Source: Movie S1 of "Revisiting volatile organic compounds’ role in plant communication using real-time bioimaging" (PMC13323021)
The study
The authors grow Arabidopsis on both sides of a Petri dish split by a porous divider that lets air pass. Caterpillars are put only on the Emitter side, and the undamaged Receiver plants on the other side are imaged, to test plant communication by airborne volatile compounds. The accession used, Col-0, makes no detectable green leaf volatiles.

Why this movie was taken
It belongs to the basic test of the imaging set-up. It shows one whole Receiver plant, about three weeks old, carrying YFP under the promoter of VSP1, a marker gene for insect stress. The wild-type Emitter plants and the diamondback moth larvae are not in view; larvae were added at the start of recording. Images are wide-field stereomicroscope YFP images, masked to the plant outline using chlorophyll autofluorescence. They are shown in false colour (no colour key given; presumably dark purple is low and yellow is high). 16 frames; the interval is not stated and no clock is printed. Scale bar 5 mm.

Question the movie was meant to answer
Does VSP1 reporter fluorescence in an undamaged plant change while neighbouring plants are exposed to caterpillars, and if so, when and where?

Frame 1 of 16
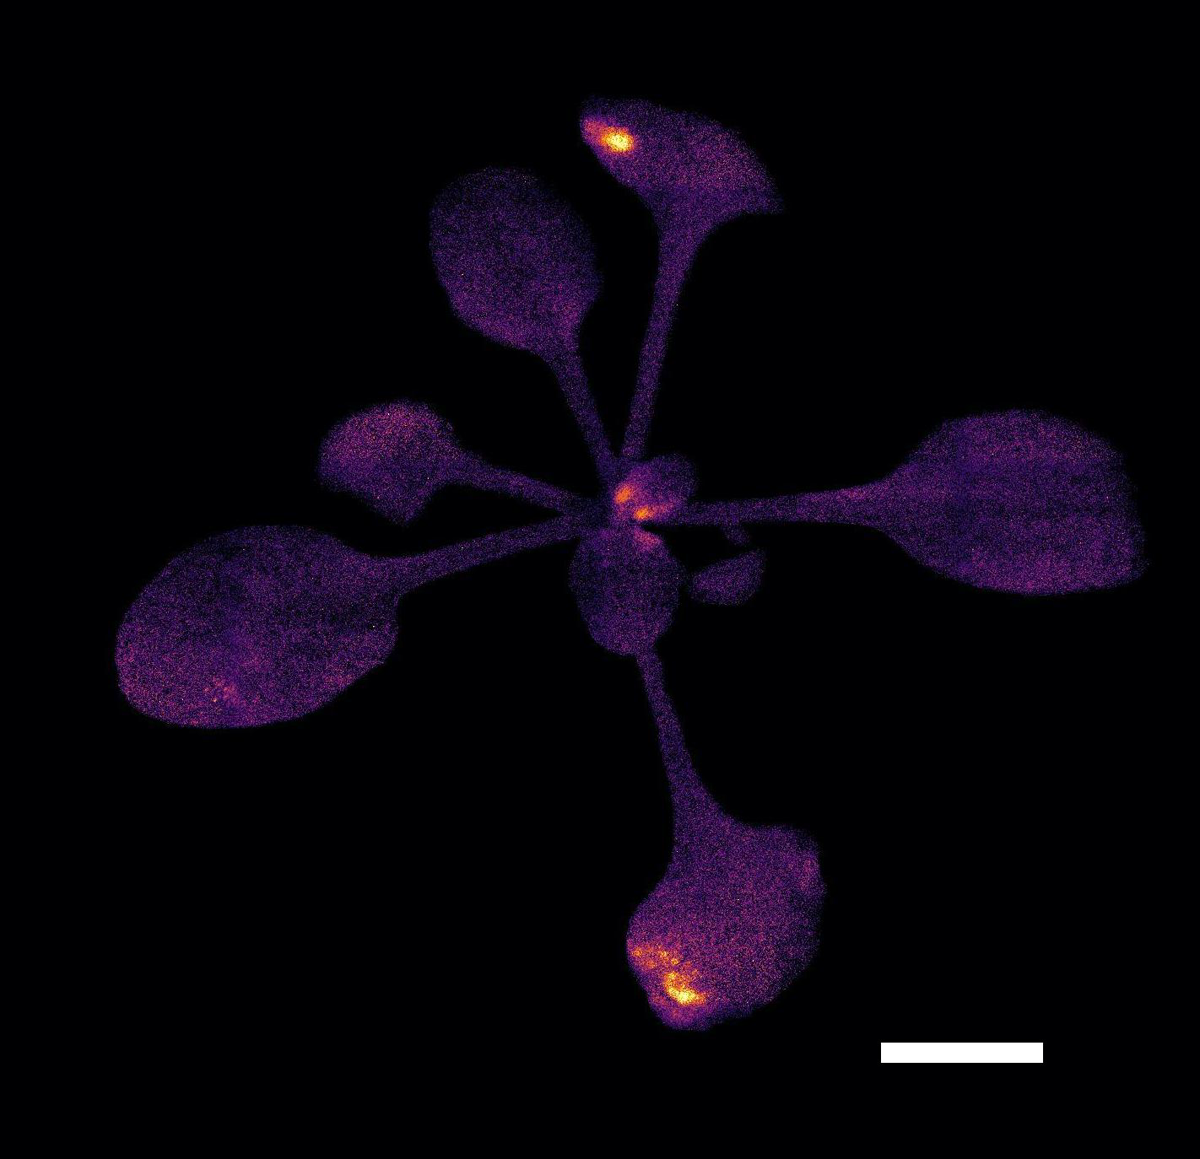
The system is a whole Arabidopsis rosette, with older leaves held out on long petioles around a centre where the youngest leaves are still emerging. Each cell carries YFP under the VSP1 promoter, a readout of jasmonate signalling. In other work, wounding or feeding makes cells produce jasmonoyl-isoleucine, which binds the COI1 receptor and triggers destruction of JAZ repressors; MYC transcription factors are then free to switch on defence genes, VSP1 among them. The experiment asks whether airborne cues from chewed neighbours can engage this promoter in an unwounded plant. Because Col-0 makes no detectable green leaf volatiles, any response would need another cue. YFP must also be made and mature, so it should lag the promoter, and it can persist after the promoter falls silent.

At the start, most blades and petioles show only a dim, fairly even signal, a low baseline that may be partly autofluorescence. The reporter is already strong in patches near the margins of two outer leaves, and moderate at the bases of the young central leaves. With larvae only just added, these patches probably predate any neighbour cue: perhaps earlier local stress or contact in the outer leaves, and developmental VSP1 expression in the young tissue, as known from other studies.

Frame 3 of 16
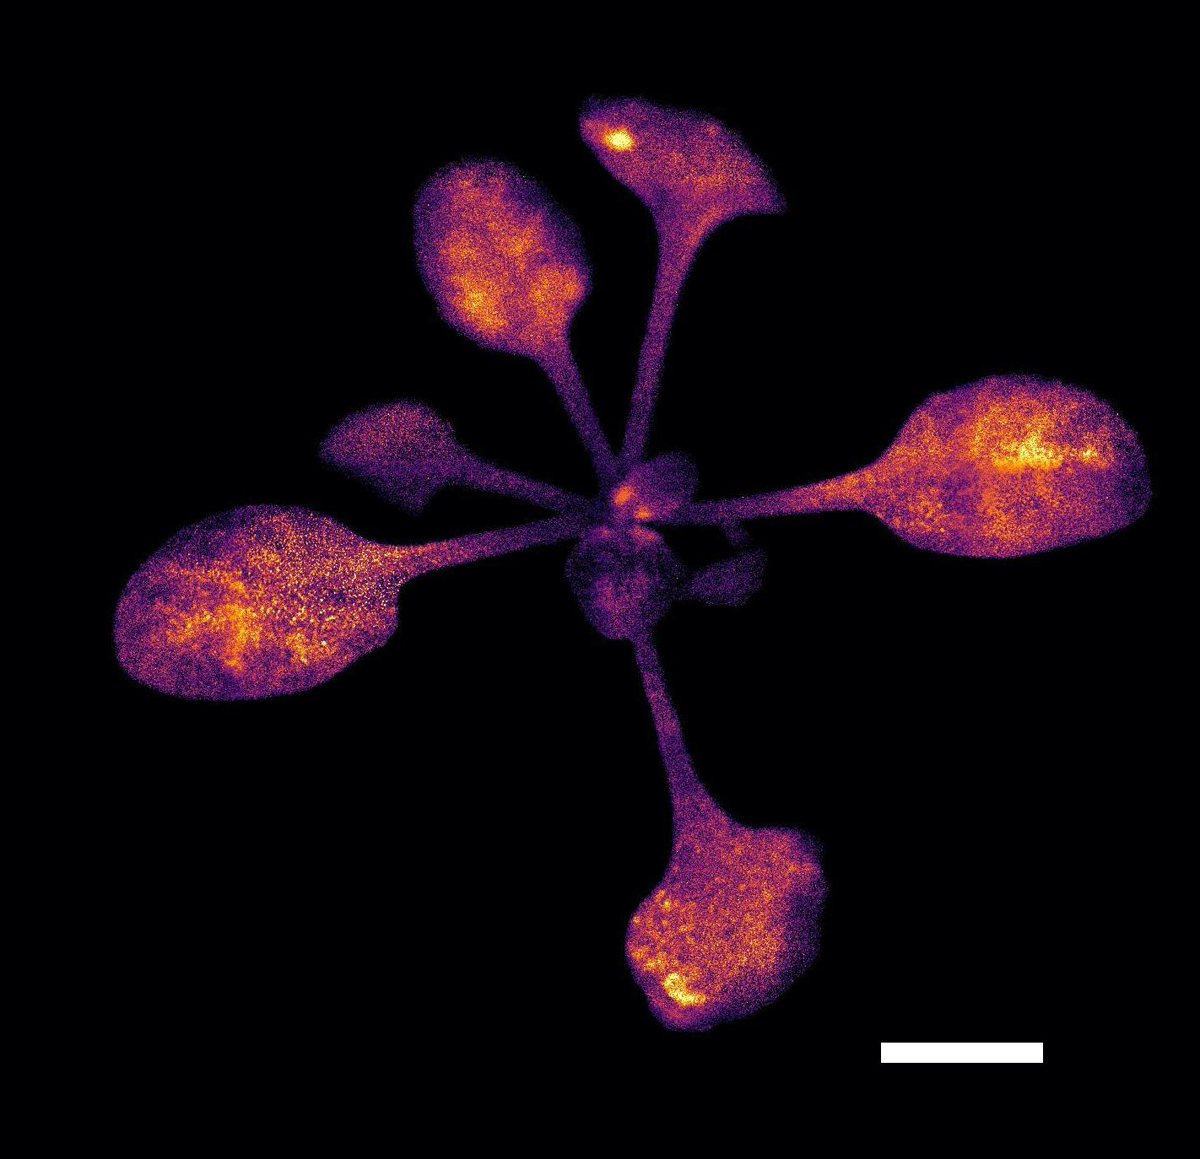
The mature leaves are now switching on VSP1. YFP rises only slightly at first, including where the right-hand leaf's petiole meets its blade, then climbs steeply across several large blades. That lag and surge fit promoter activation followed by YFP synthesis and maturation. The young leaf lying over the bottom leaf's petiole also starts to respond, more weakly, in its central blade and at its base. The tiny leaf beside the centre, probably a cotyledon, stays flat and the small left leaf barely rises, so a global brightness shift cannot explain the gain. Leaves may differ in competence or take up different amounts of the cue.

The response is patchy within blades, strongest in central areas and speckled near the base of one leaf, suggesting that groups of cells differ in cue exposure or jasmonate sensitivity. It does not spread outward from the marginal patches present at the start, and separate leaves rise together. This favours a cue reaching many leaves at once, such as an airborne signal, over a wound signal from those patches. A daily rhythm or response to handling remains possible, since this movie has no undamaged-neighbour control.

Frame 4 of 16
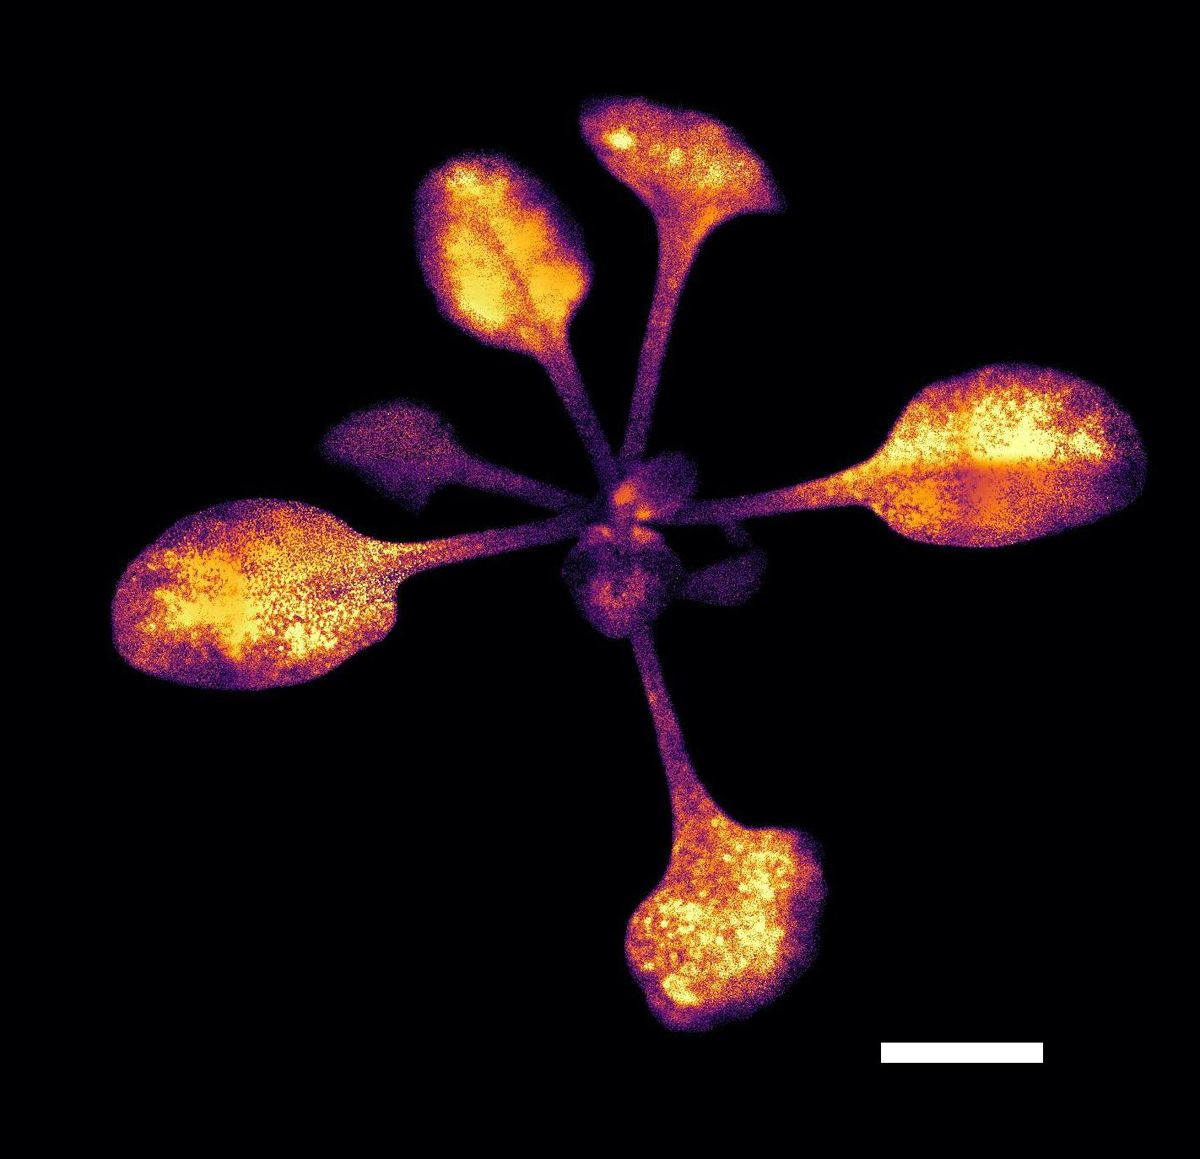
The mature leaves are building up VSP1 reporter quickly, and the response now includes the fifth large leaf, at the top, which had lagged. New bright foci in its blade are separate from its original marginal patch, again arguing against spread from that patch. YFP is probably long-lived, so the rise shows that synthesis outpaces loss, not that the promoter is still accelerating.

The lamina cells carry most of the gain: in the upper-left leaf the midrib stays darker than the tissue beside it, while blade edges and much of each petiole lag. In the right-hand leaf the straight border between a bright and a dim half stays put while the leaf shifts, so it is probably an imaging seam, not a difference between half-blades. The bottom leaf lights up in small islands, probably cell groups crossing a jasmonate threshold at different times. The brightest areas look flat and may be saturated, hiding further differences.

The young leaf over the bottom petiole is now clearly induced, in a U-shaped patch across its blade and at both sides of its base, though far less than the mature leaves. The small left leaf and the probable cotyledon hardly change. Competence therefore does not simply switch off in young leaves.

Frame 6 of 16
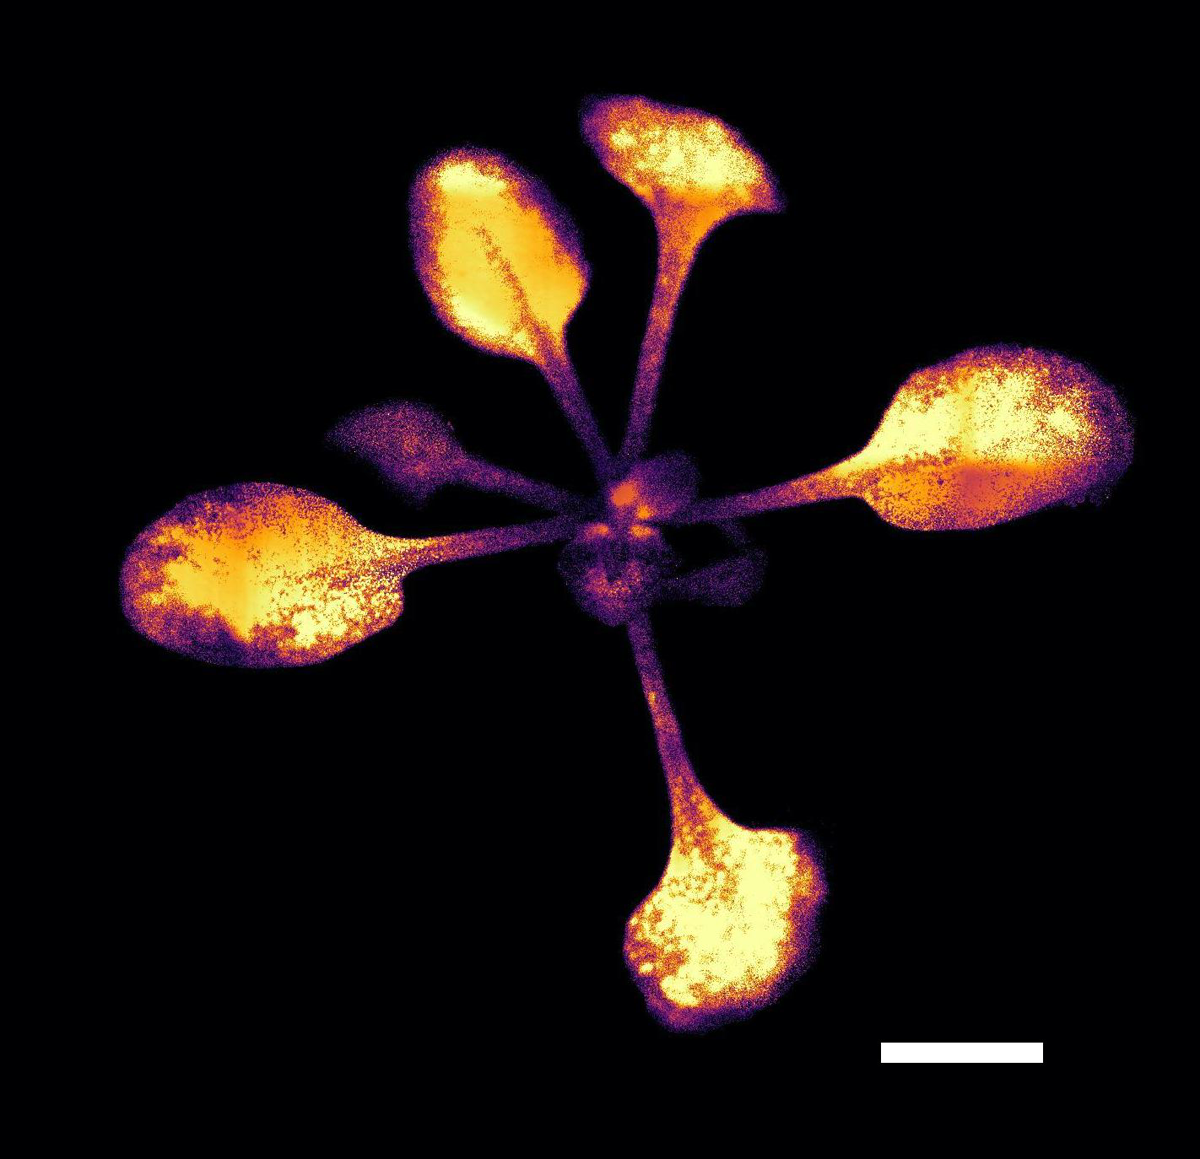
The mature leaves are recruiting more of their blade cells into the VSP1 response. In the bottom leaf, the bright islands have merged into an almost continuous field, and the speckled base of the left leaf is filling in. The top leaf's centre has caught up, so its cells responded later than those in other leaves. New gain arises between existing foci rather than from one advancing front, consistent with cells crossing a jasmonate threshold at different times. Blade margins and most petiole tissue stay low.

The young leaf over the bottom petiole behaves differently: the patch in its blade has stopped rising while its bases still creep up. Its signal is well below saturation, so this plateau is real and suggests a smaller and earlier limit to its response. The small left leaf gains only a few faint foci near its blade base; the probable cotyledon gains nothing.

The left and right leaves have shifted and look slightly foreshortened, probably because their petioles are lifting the blades, as in daily leaf movement. The smooth plateaus in the upper-left and left leaves are likely detector saturation, so a slowing response there would go unseen.

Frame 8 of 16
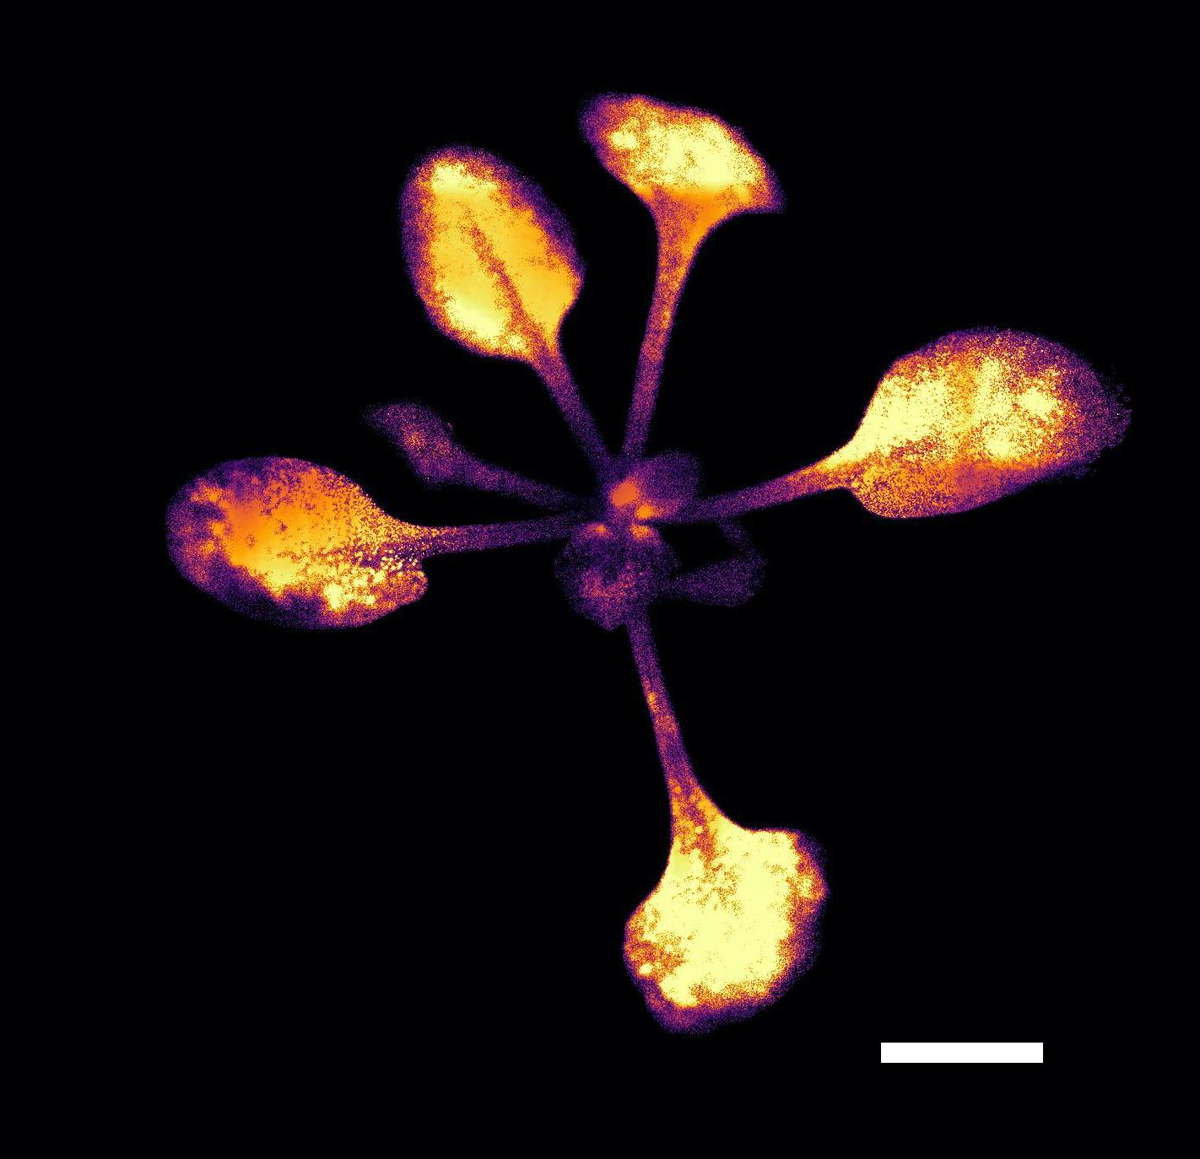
The Receiver's VSP1 response is maturing, with less new gain than in the early surge. The clearest rise is in the bottom leaf, which hardly moves: its cells keep filling the dark gaps between bright islands, and the top leaf's central blade also brightens slightly. YFP synthesis therefore still outpaces loss there, although likely saturation could hide part of the rise.

The left leaf swings inward, its tip moving about 3 mm in two steps, and looks shorter and dimmer, while the small leaf beside it narrows and the right leaf shifts too. The petioles are probably lifting the blades through daily movement. Jasmonate is an unlikely driver, since in wounded Arabidopsis it lowers leaves (PMC9197076). The left leaf's dimming probably reflects tilt and uneven imaging rather than VSP1 shutting off: its centre stays smooth, as saturated tissue does, even where it looks dimmer.

The young leaf over the bottom petiole holds its modest signal, while the youngest bases above it stay bright. The small left leaf shows faint foci near its blade base but no general induction, even though the mature leaves have stayed bright for several frames. Any signal those leaves export is not strongly activating VSP1 there.

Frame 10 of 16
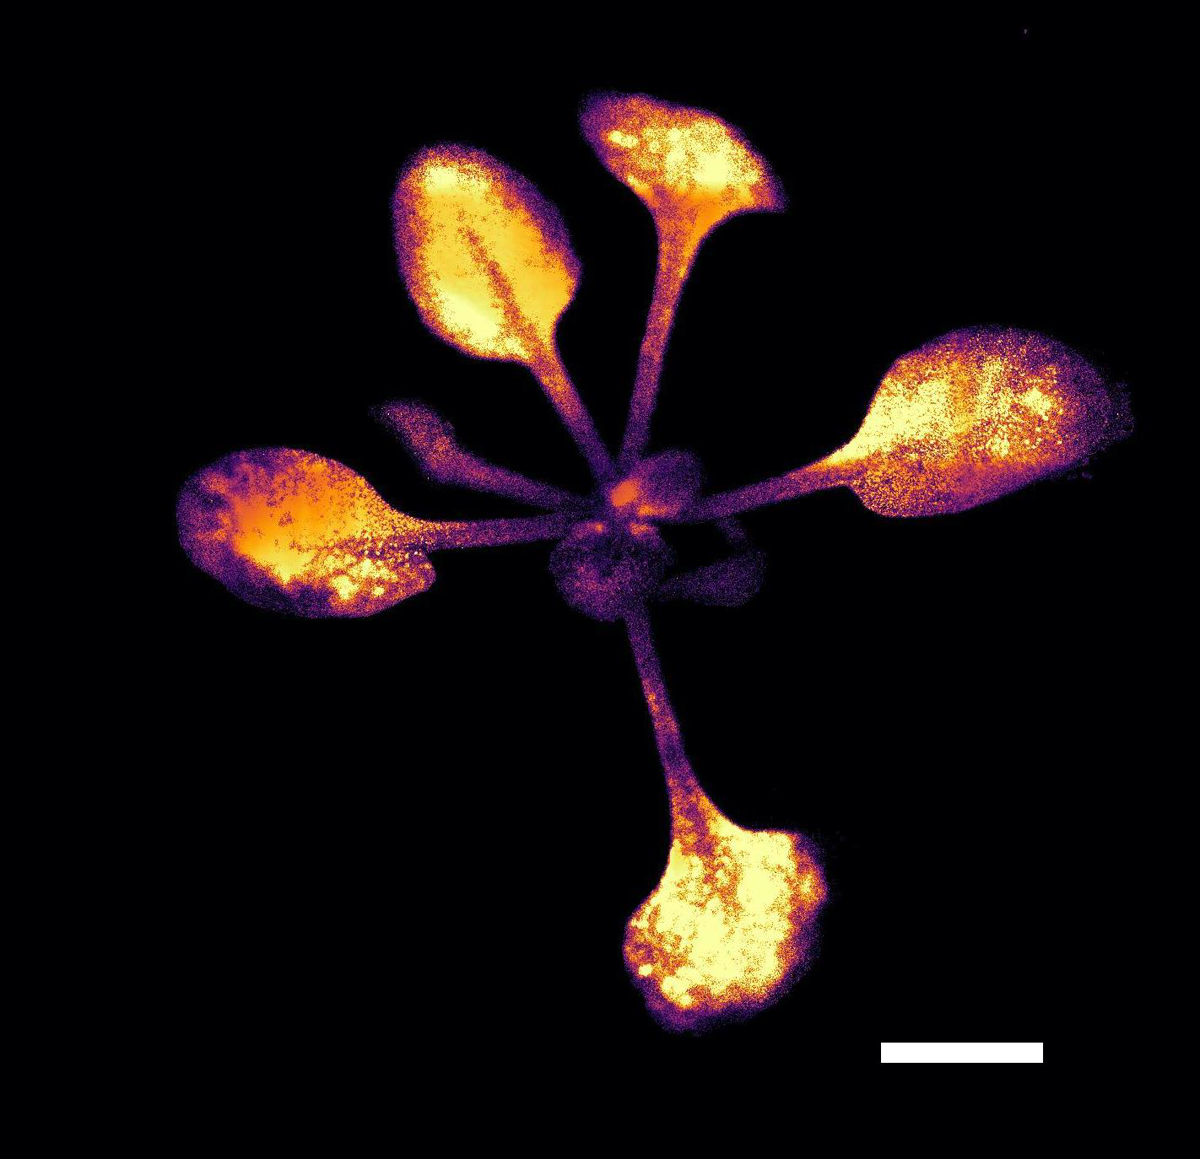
The Receiver's VSP1 response has probably passed its peak in several leaves. The whole plant looks dimmer for one step, including the probable cotyledon that never responded, so much of that dip is imaging. Most tissue then rebrightens, but in the bottom leaf, which barely moves, the dark gaps that opened between bright islands stay open. The top leaf and the right leaf's bright field also stay below their earlier level, and so do the blade patch and base of the young leaf over the bottom petiole. YFP loss now seems to exceed synthesis there, implying that promoter output had already fallen. In other work, jasmonate responses are damped by newly made JAZ repressors and by CYP94 enzymes that oxidise jasmonoyl-isoleucine (PMC4473988); a weakening airborne cue or a daily rhythm could do the same.

The upper-left leaf returns fully to its earlier brightness, and its petiole brightens slightly, so the decline is not uniform. Saturation there could hide some loss. The bottom leaf's islands probably stand out because those cells accumulated the most YFP.

The left leaf moves only slightly farther inward and its centre is still smooth and probably saturated, so its reporter loss cannot yet be judged.

